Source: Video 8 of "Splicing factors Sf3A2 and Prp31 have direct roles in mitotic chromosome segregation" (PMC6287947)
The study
The authors examine two conserved pre-mRNA splicing factors, Sf3A2 and Prp31, in dividing Drosophila and human cells. They use RNAi in cultured cells and larval brains, and inject antibodies into living syncytial Drosophila embryos to perturb the proteins acutely.

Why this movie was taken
It belongs to the injection series, in which embryos were injected at different cell cycle stages. This embryo received affinity-purified anti-Prp31 antibody (2-5 mg/ml; embryos injected at about cycle 10-11), and imaging begins after nuclear envelope breakdown (NEB). Filming generally started no more than 30 s after injection. Tubulin-GFP (green) reports microtubules; histone-RFP (red/orange) reports chromosomes. Single panel, many nuclei in a shared cytoplasm. Spinning-disk confocal, maximum projections of five slices, 22 °C. The printed clock runs from 00:00 to 06:26 (read as min:s from start of imaging); the interval is not stated for this movie, but the clock and frame count suggest about 2 s. Scale bar 10 µm.

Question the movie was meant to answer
When the antibody is injected and filming starts after NEB, what do the spindles and chromosomes do, and when does any change from normal mitosis appear?

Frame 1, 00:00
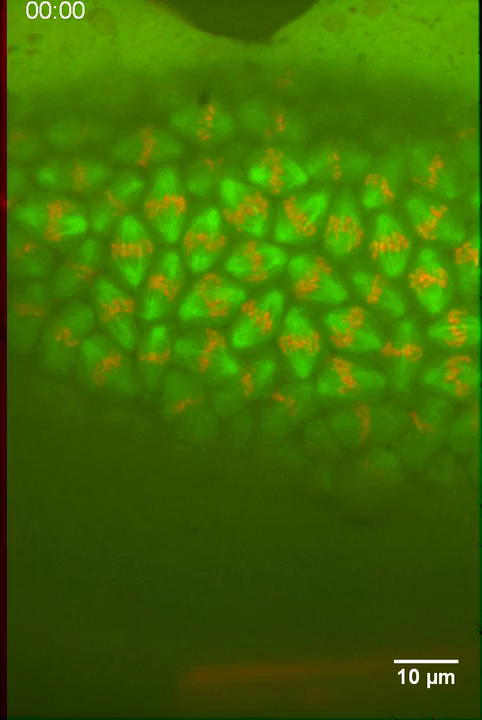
This is a syncytial *Drosophila* embryo, in which many nuclei share one cytoplasm and divide almost in step, driven by maternal stores and cycling Cdk1 activity. At each nucleus, two centrosomes and the chromosomes organise a spindle. In other work, the nuclear envelope at this stage opens mainly near the poles, letting cytoplasmic tubulin enter. Kinetochores then capture microtubules, chromosomes congress, and the checkpoint delays anaphase until they are attached.

Prp31 is a splicing factor, so slow depletion by RNAi could disturb mitosis simply by starving cells of correctly spliced transcripts. Antibody injected minutes before division leaves little time for that, and transcription is still low in these cycles. A rapid defect would therefore point to a direct mitotic role; a normal division would suggest Prp31 is dispensable once the envelope has opened, or that the antibody arrived too late.

The nuclei are now in prometaphase, nearing metaphase. Tubulin-GFP already fills bipolar, tapered spindles about 10 µm long, some with visible fibre bundles. Histone-RFP marks condensed chromosomes around the spindle equators, but many plates remain broad and ragged, so congression is probably unfinished. No sister chromatids have separated. Ragged plates alone cannot yet be called an antibody effect; nuclei toward the margins look dimmer probably because the embryo surface curves out of focus.

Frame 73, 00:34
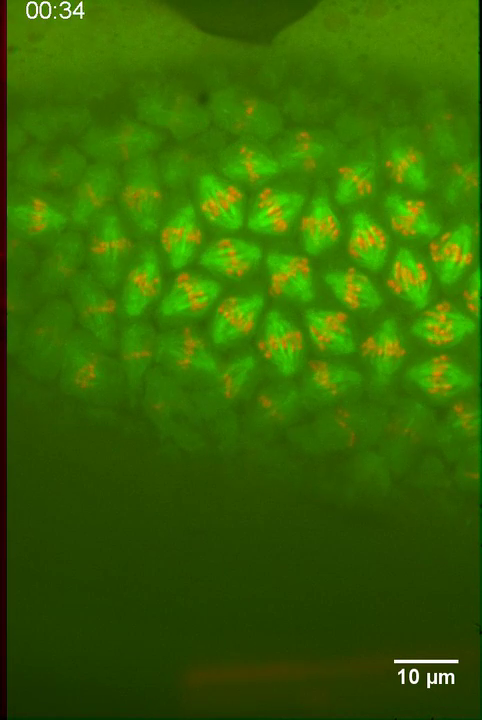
The spindles are holding in late prometaphase or a metaphase-like state: they stay bipolar, and no nucleus separates its sister chromatids in these 34 s. Within the tubulin-GFP signal, the diffuse haze gradually gives way to clearer bundles running from pole to equator, probably kinetochore fibres becoming more prominent as the looser microtubules between them thin out. Over the same period the histone-RFP masses resolve into discrete blobs and short rods, many lying side by side along the spindle axis, which fits chromosomes held by opposing fibres.

Yet the plates do not tighten into narrow bands, and several remain staggered or bent, so alignment is still incomplete. In normal embryos at these cycles metaphase is short, so this pause is not yet abnormal; a persistently ragged plate would point to an attachment problem that keeps the checkpoint active. The marginal spindles fade mostly because the embryo surface shifts in focus, so their dimming should not be read as microtubule loss.

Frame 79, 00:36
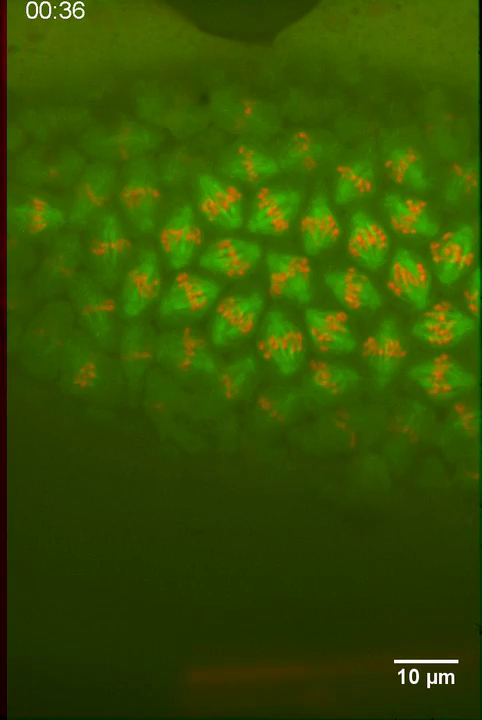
The spindles and chromosomes stay essentially as they were: over these two seconds no nucleus enters anaphase, and each spindle keeps its two poles, its length and its orientation. The tubulin-GFP signal drops everywhere at once, including in the surrounding cytoplasm and the empty background, so this is a change in imaging rather than microtubule depolymerisation. Real disassembly would release tubulin into the cytoplasm and make the spindles shrink or lose their taper, and neither happens.

The same chromosome blobs sit in the same staggered positions around the equators, still spread along the spindle axis. The sister chromatids therefore probably remain joined, with cohesin intact and Cdk1 activity still high. So short an interval cannot distinguish a checkpoint held on by faulty attachments from ordinary metaphase, and it gives no evidence yet of an acute anti-Prp31 effect.

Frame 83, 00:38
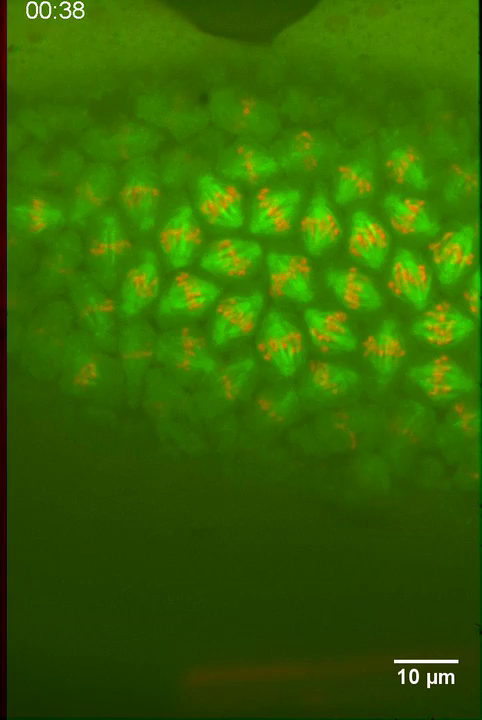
The spindles stay in the same late prometaphase or metaphase-like state: every one that can be followed keeps its two poles, length and orientation, and no sister chromatids move apart. The tubulin-GFP signal recovers across the spindles and cytoplasm within two seconds, without any growth or reshaping of the spindles. This supports the earlier reading that the dip came from imaging and not from microtubule loss.

With the signal restored, pole-to-equator bundles are visible again and end among the chromosomes, as expected of kinetochore fibres, so many chromosomes are probably attached. The histone-RFP blobs nonetheless keep their staggered places around the equators. Steady spindle length fits a balance of microtubule growth and loss, as in normal metaphase, but would also fit a checkpoint delay. These two seconds neither reveal an anti-Prp31 defect nor exclude one; the timing of anaphase will be more telling.

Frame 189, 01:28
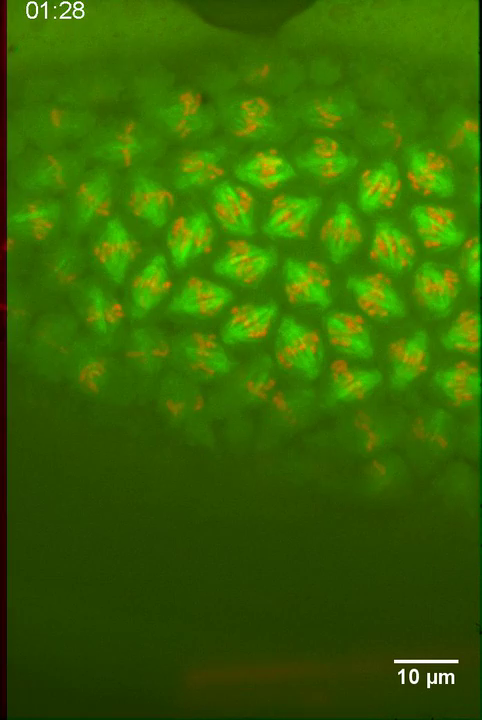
The spindles keep shuffling chromosomes that have not settled into a flat plate: after a further 50 s they are still bipolar, about 8–9 µm long, and no nucleus shows two clean sets of sister chromatids moving apart. The histone-RFP blobs change places around each equator, and the group loosens slightly along the spindle axis, from about 3.0 to 3.4 µm deep, with some chromosomes well toward one pole. This fits chromosomes being pushed and pulled by dynamic fibres without reaching a shared balance point.

Robust pole-to-equator tubulin-GFP bundles persist, so a general loss of spindle microtubules is unlikely. Faulty or unstable kinetochore attachment is possible, but neither kinetochores nor the checkpoint is visible here. In the mock-injected embryo of the same study, plates are also ragged and about 3.5 µm deep through metaphase, and those nuclei then divide. Staggered chromosomes alone therefore do not establish an acute anti-Prp31 effect, although here they spread over a larger share of shorter spindles. The upper nuclei become clearer because focus shifts, one showing its chromosomes as a ring, probably a tilted plate.

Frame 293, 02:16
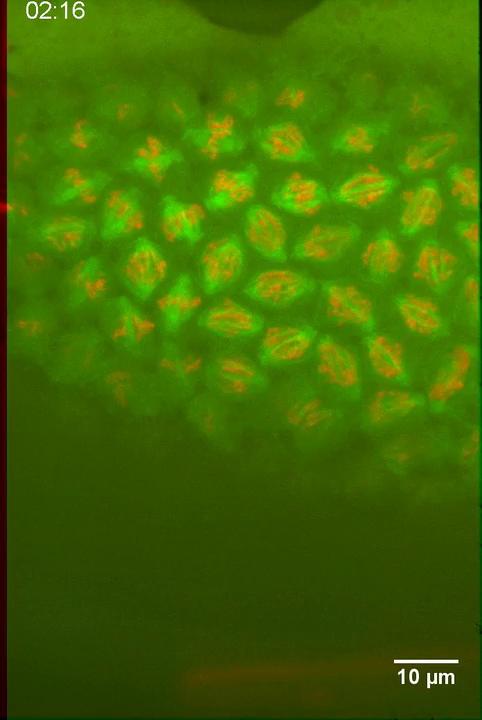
The nuclei now appear to be leaving metaphase and entering anaphase, in a wave rather than all at once. A spindle near the right-hand margin changes first, at about 01:44; its neighbours follow over the next 30 s, while many leftmost nuclei still hold compact, ragged plates. This resembles the mitotic waves known in these embryos, where Cdk1 inactivation and APC/C activity spread through shared cytoplasm.

In each changing spindle, histone-RFP blobs become long strands along the pole-to-pole axis, tapered spindles become ovals, and tubulin-GFP bundles dim relative to spindles not yet changed. Probably cohesin has been cleaved and chromatids are being drawn poleward with trailing arms, as kinetochore fibres shorten. But no nucleus shows two clean sets, and chromatin still spans the middle, plausibly because the plates never aligned. Early anaphase also looks like this, so bridges or lagging chromatids are not yet established. A lasting checkpoint arrest, which I raised earlier, now looks unlikely.

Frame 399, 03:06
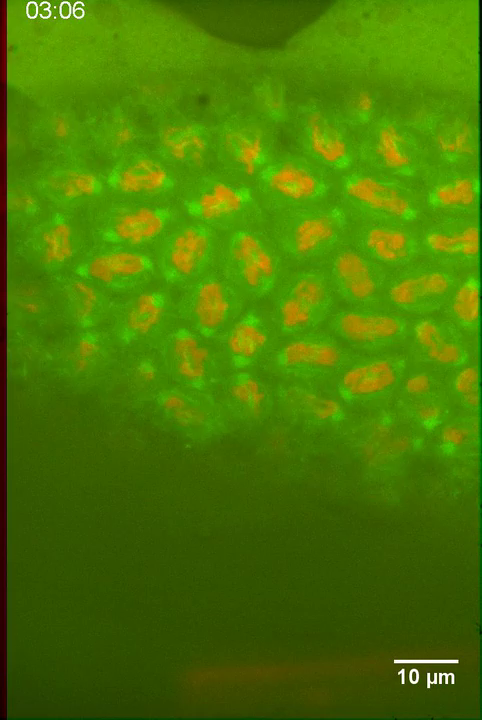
The nuclei enter anaphase but do not complete it. As the wave reaches the nuclei on the left, still holding ragged plates at 02:16, histone-RFP chromatin in most spindles stretches poleward from about 3 to 6–8 µm, so sister linkage has probably given way at least in part and kinetochore fibres are pulling. In several spindles the poles also part by about 1–2 µm. Then the stretch stalls: chromatin still fills the middle, many masses begin to shorten, and the strands merge into smoother bodies, probably as chromosomes decondense. Only one nucleus near the right margin appears as two small bodies. In the mock-injected embryo of the same study, early anaphase looks similar, but two sets part within about 40 s.

Tubulin-GFP bundles fade while compact foci strengthen at the poles, probably centrosomal asters persisting as kinetochore fibres disassemble. Several nuclei keep a short bright bundle along the axis inside the chromatin, perhaps a rudimentary central spindle, much weaker than the control's. Falling Cdk1 activity would explain spindle loss and decondensation, so the cell cycle runs on although segregation stalls. Poor attachment, unresolved sister linkage or weak midzone pushing would each fit. This strongly suggests an acute effect of the injected antibody.

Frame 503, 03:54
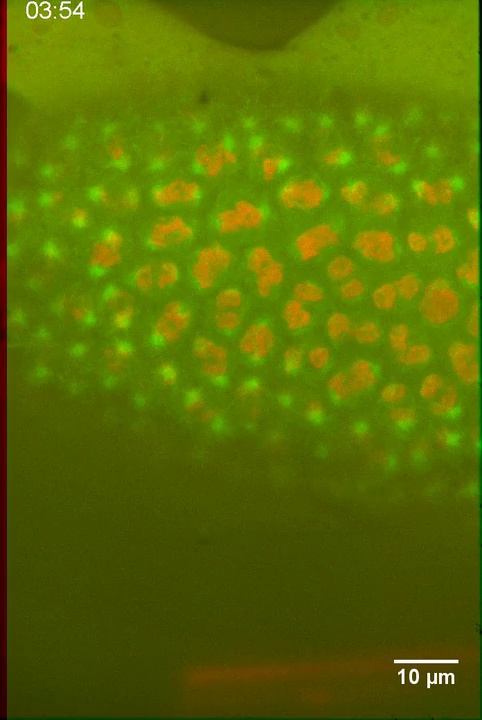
The nuclei are now re-forming in a telophase-like state, and the stalled segregation collapses into misshapen nuclei. The asters draw closer again by about 1–2 µm in several nuclei, and many stretched histone-RFP masses shorten as spindle fibres disappear, probably because nothing is left to hold chromatin and poles apart. The masses smooth and round up first on the right and then leftward, following the earlier wave, which fits decondensation and probably nuclear envelope reassembly.

Some masses pinch at the middle and resolve into two small rounded bodies about 4 µm apart. Many others stay single, lumpy or two-lobed, including one large round mass near the right margin. Sister linkage therefore probably gave way in at least some nuclei, but whether each pair received equal genomes cannot be judged.

The short tubulin-GFP bundles inside the chromatin fade within this interval, while compact asters persist beside it. In the mock-injected embryo, a thick central spindle still separates the daughter nuclei at the comparable stage. Here pole separation began but was not sustained, probably for want of such a midzone, which would explain the closely spaced pairs. A focus shift around 03:40 briefly hides many nuclei, so single-frame losses there mean little.

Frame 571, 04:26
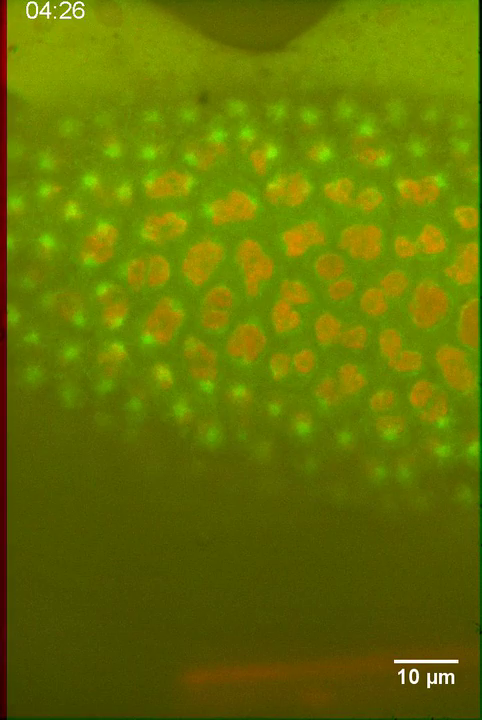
The failed division is settling into interphase-like nuclei: the chromatin continues to decondense, and single masses are not resolving into new pairs. Histone-RFP bodies swell modestly, and their signal becomes more even, with rounder outlines. A few right-hand nuclei, most clearly the large round one, become darker than the surrounding cytoplasm in tubulin-GFP. They now exclude tubulin, evidence that a nuclear envelope has closed and is transporting again. Leftward nuclei lag, as the earlier wave predicts.

The paired nuclei do not move apart. Their centres remain only about 3–4 µm apart, and swelling closes the gap in some pairs until they touch. Several pairs have visibly unequal members, which suggests unequal chromosome shares, although projected area is only a rough guide to DNA content. The large round nucleus near the right margin stays single and may have kept both chromatid sets.

Tubulin-GFP asters persist, often at opposite ends of one undivided mass, with faint tubulin around many nuclei but no central spindle. The centrosomes and cytoplasmic cycle have therefore moved on without proper chromosome separation.

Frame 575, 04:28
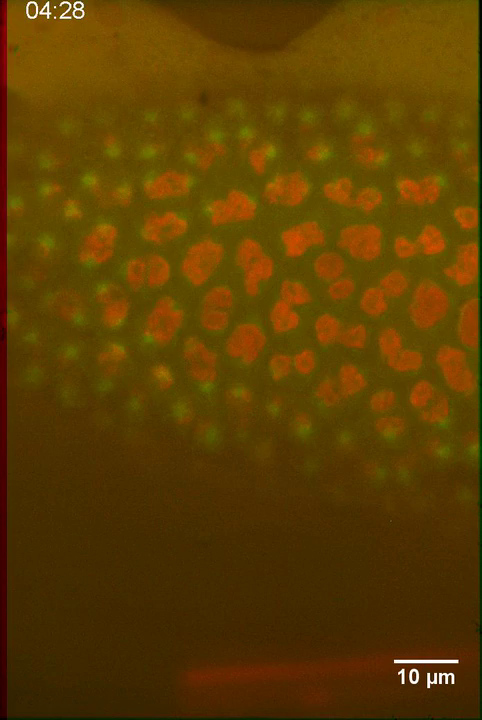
The nuclei stay in the same early interphase-like state over these two seconds: no mass splits, no pair moves apart or fuses, and the asters keep their places beside the chromatin. The tubulin-GFP signal falls abruptly everywhere, including in the background outside the embryo, as it did at 00:36, so this is an imaging dip and not aster disassembly.

With less tubulin-GFP haze over them, the histone-RFP outlines are easier to read. Nuclei farther left are still lobed, some with chromatin-poor gaps inside, whereas many farther right are smoother and rounder, as expected if they left mitosis earlier. The lobes probably mark chromosomes or chromosome groups that decondensed where they lay scattered and are still merging into one nucleus. That would carry the earlier failure of alignment and separation into nuclear shape, although without an envelope marker it remains a guess.

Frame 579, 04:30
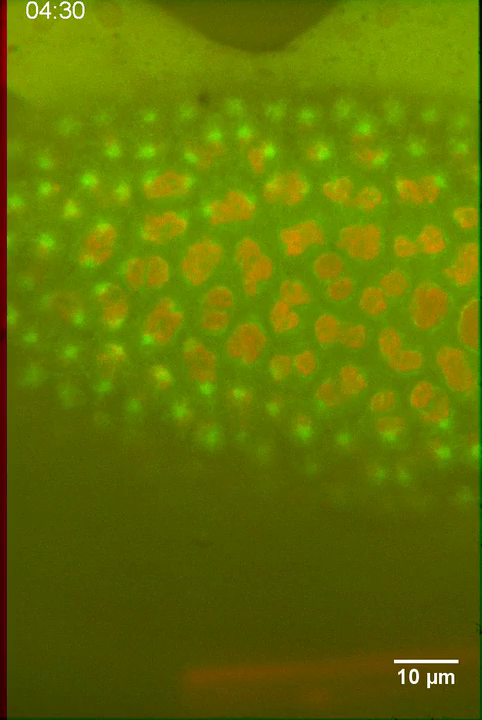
The nuclei remain in the same early interphase-like state: over these two seconds no mass divides, no pair separates or fuses, and the lobed outlines keep their shapes. The tubulin-GFP signal returns everywhere at once, background included, while the asters reappear in the same places, confirming that the dip at 04:28 came from imaging.

With tubulin visible again, several single, undivided chromatin masses still have an aster at each end. Those centrosomes evidently kept their bipolar arrangement although the chromosomes between them never separated into two nuclei. A thin tubulin rim also outlines many of the rounder nuclei, probably interphase microtubules gathering around a rebuilt envelope. No bundled midzone is evident between the closely spaced pairs, so nothing appears positioned to push them apart. Asters look brightest toward the left and the margins, which could reflect later mitotic exit there, or a focal plane passing nearer the centrosomes where the embryo curves away.

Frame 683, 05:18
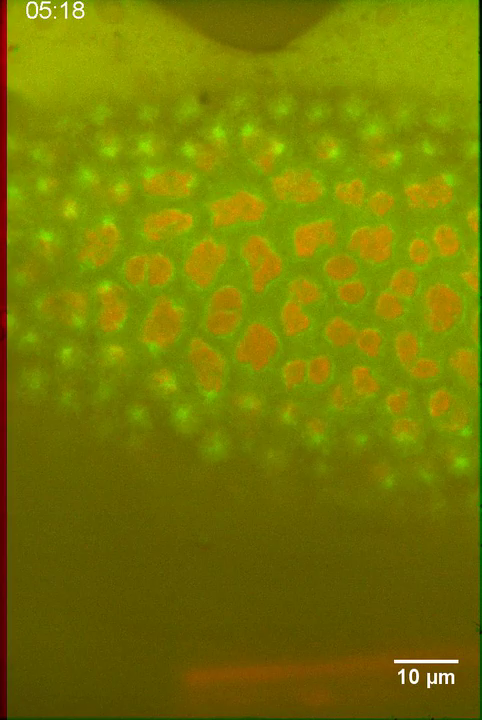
The nuclei are maturing into interphase without repairing the failed segregation. The clearest step is that most nuclei at the centre and right, lobed singles and pairs alike, now look darker than the cytoplasm in tubulin-GFP, while those on the left only begin to. They exclude tubulin, so each has probably rebuilt a closed, transporting envelope, in the same right-to-left order as mitotic exit. Histone-RFP becomes more even as several chromatin-poor gaps fill in, which fits continued decondensation and import. Many single masses stay lobed, so swelling has not rounded out the scattered-chromosome shape.

Most pairs stay 3–5 µm apart. One pair near the centre now presses together with only a thin seam between its halves, while in a couple of others farther right, narrow chromatin links give way to a small gap with little change in spacing. Some sister sets were therefore probably still joined by chromatin at exit, although a link moving out of focus would look similar. The large round nucleus near the right margin stays single.

Tubulin-GFP asters look weaker and more diffuse while faint rims persist around nuclei. Microtubules may be shifting to an interphase array, but rising background haze also lowers aster contrast.

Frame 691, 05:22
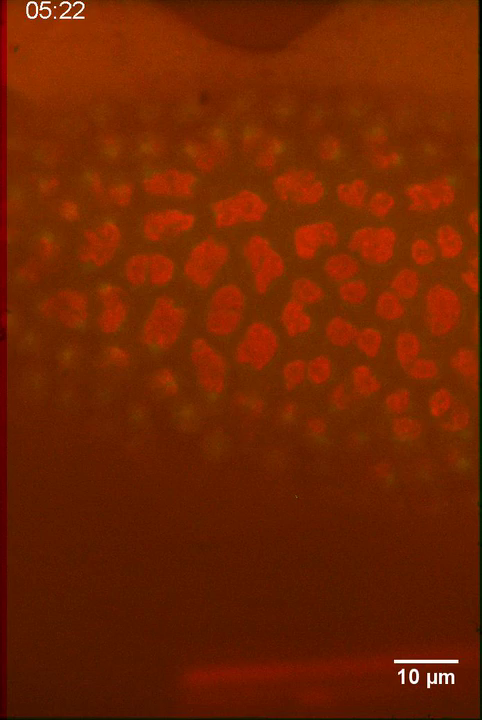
The nuclei hold the same early interphase-like state over these four seconds: no mass divides, no pair separates or fuses, and the lobed outlines persist. Tubulin-GFP falls abruptly everywhere, background included, as in the earlier dips, so the loss of asters and nuclear rims from view is not microtubule disassembly.

Histone-RFP now shows chromatin shape with little tubulin haze. Many large single nuclei keep notches and lobes, whereas most small paired ones are rounder, probably because compact chromosome groups make smoother nuclei than scattered ones. The tightly pressed central pair looks more like one oval, but its seam only loses contrast as tubulin-GFP drops, so this is not fusion. That seam was probably tubulin-containing cytoplasm between two closely apposed nuclei. Some pairs farther right still appear to touch, so my earlier suggestion that chromatin links were giving way there should be held more loosely.

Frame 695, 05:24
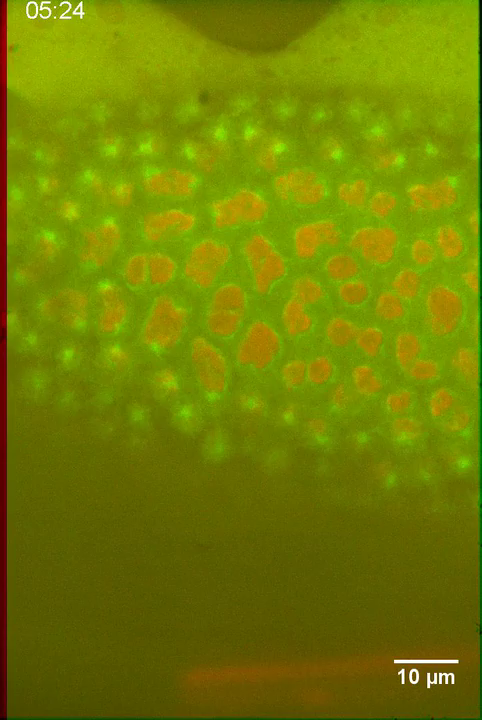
The nuclei stay in the same early interphase-like state over these two seconds: none divides, fuses or rounds up. Tubulin-GFP returns everywhere at once, background included, and the asters and nuclear rims reappear where they were, so the dip at 05:22 was again an imaging change.

The restored tubulin rims follow the notches of many lobed nuclei as well as the smooth outlines of round ones, and the interiors of most central and right-hand nuclei are darker than the cytoplasm. Many lobed masses therefore exclude tubulin just as round nuclei do, so each is probably enclosed by a working envelope as one irregular nucleus. A tubulin seam reappears between the halves of the tightly pressed central pair, supporting cytoplasm between two apposed nuclei, though it looks incomplete and a remaining connection is possible. Another pair, to the right of centre, still appears joined by a narrow histone-RFP neck with or without the tubulin signal. That fits incompletely separated chromatin, but two nuclei overlapping in projection could look the same.

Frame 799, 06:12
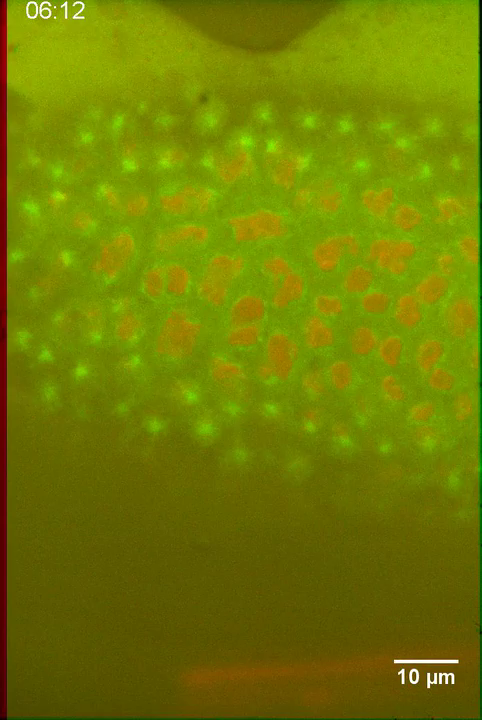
The nuclei remain in interphase with the failed segregation unrepaired: large lobed nuclei stay single, and no pair moves apart. Nuclei and asters drift together by about 3 µm, keeping their neighbours, so this is probably cortical or cytoplasmic flow, which is common after mitosis in these embryos, and not chromosome movement.

The tightly pressed central pair now shows a clear seam of tubulin-containing cytoplasm, while its centres stay about 4 µm apart. The pair right of centre that seemed joined by a neck also shows a gap. These are probably separate nuclei, so the lasting connections I suggested now look less likely, although a thin link could have left focus.

Many histone-RFP profiles shrink and their tubulin rims blur, while marginal asters sharpen. A changing focal depth explains this better than chromatin compaction. Defective nuclei do sink inward in other syncytial embryos, but sinking cannot be shown here. An undivided nucleus left of centre keeps its internal gap, a trace of scattered chromosomes.

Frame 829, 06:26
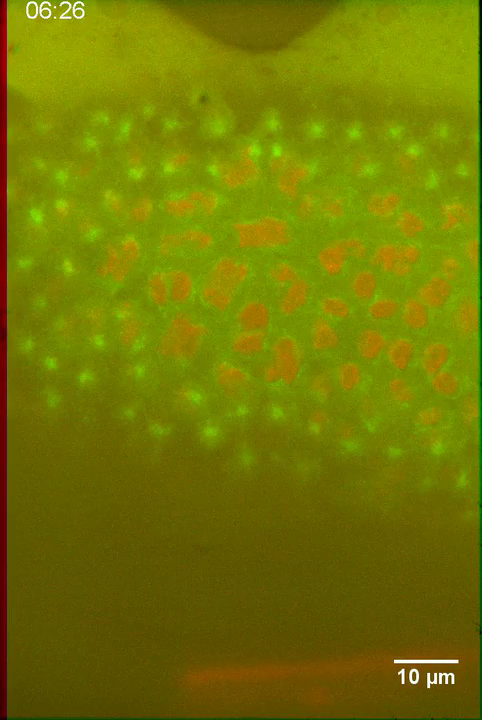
The nuclei are still in interphase as the movie ends, and in these 14 s no undivided mass splits, no pair moves apart, and no chromatin recondenses for another mitosis. Nuclei and asters drift about 1–2 µm together, continuing the probable cytoplasmic flow. The hook-shaped and lobed histone-RFP nuclei keep their outlines, while the central pair stays closely apposed. Tubulin stays out of most central and right-hand nuclei, so their envelopes still hold.

Tubulin-GFP asters persist beside single nuclei, so the centrosomes still mark two poles for chromatin that never separated into two nuclei. Whether these nuclei later sink, or enter mitosis with extra or unequal chromosomes, lies beyond the recording.

Overall, the embryo already had a bipolar spindle at most nuclei when filming began, and its ragged plates were not clearly abnormal. Anaphase swept through from about 01:44, and chromatin stretched poleward but then stalled and collapsed into single masses or close pairs. That speed makes slow loss of spliced transcripts an unlikely cause and favours a direct mitotic role for Prp31, perhaps in kinetochore–microtubule attachment, although kinetochores are unmarked. The mock-injected embryo of the same study separates its chromatids, so injection alone is a poor explanation.

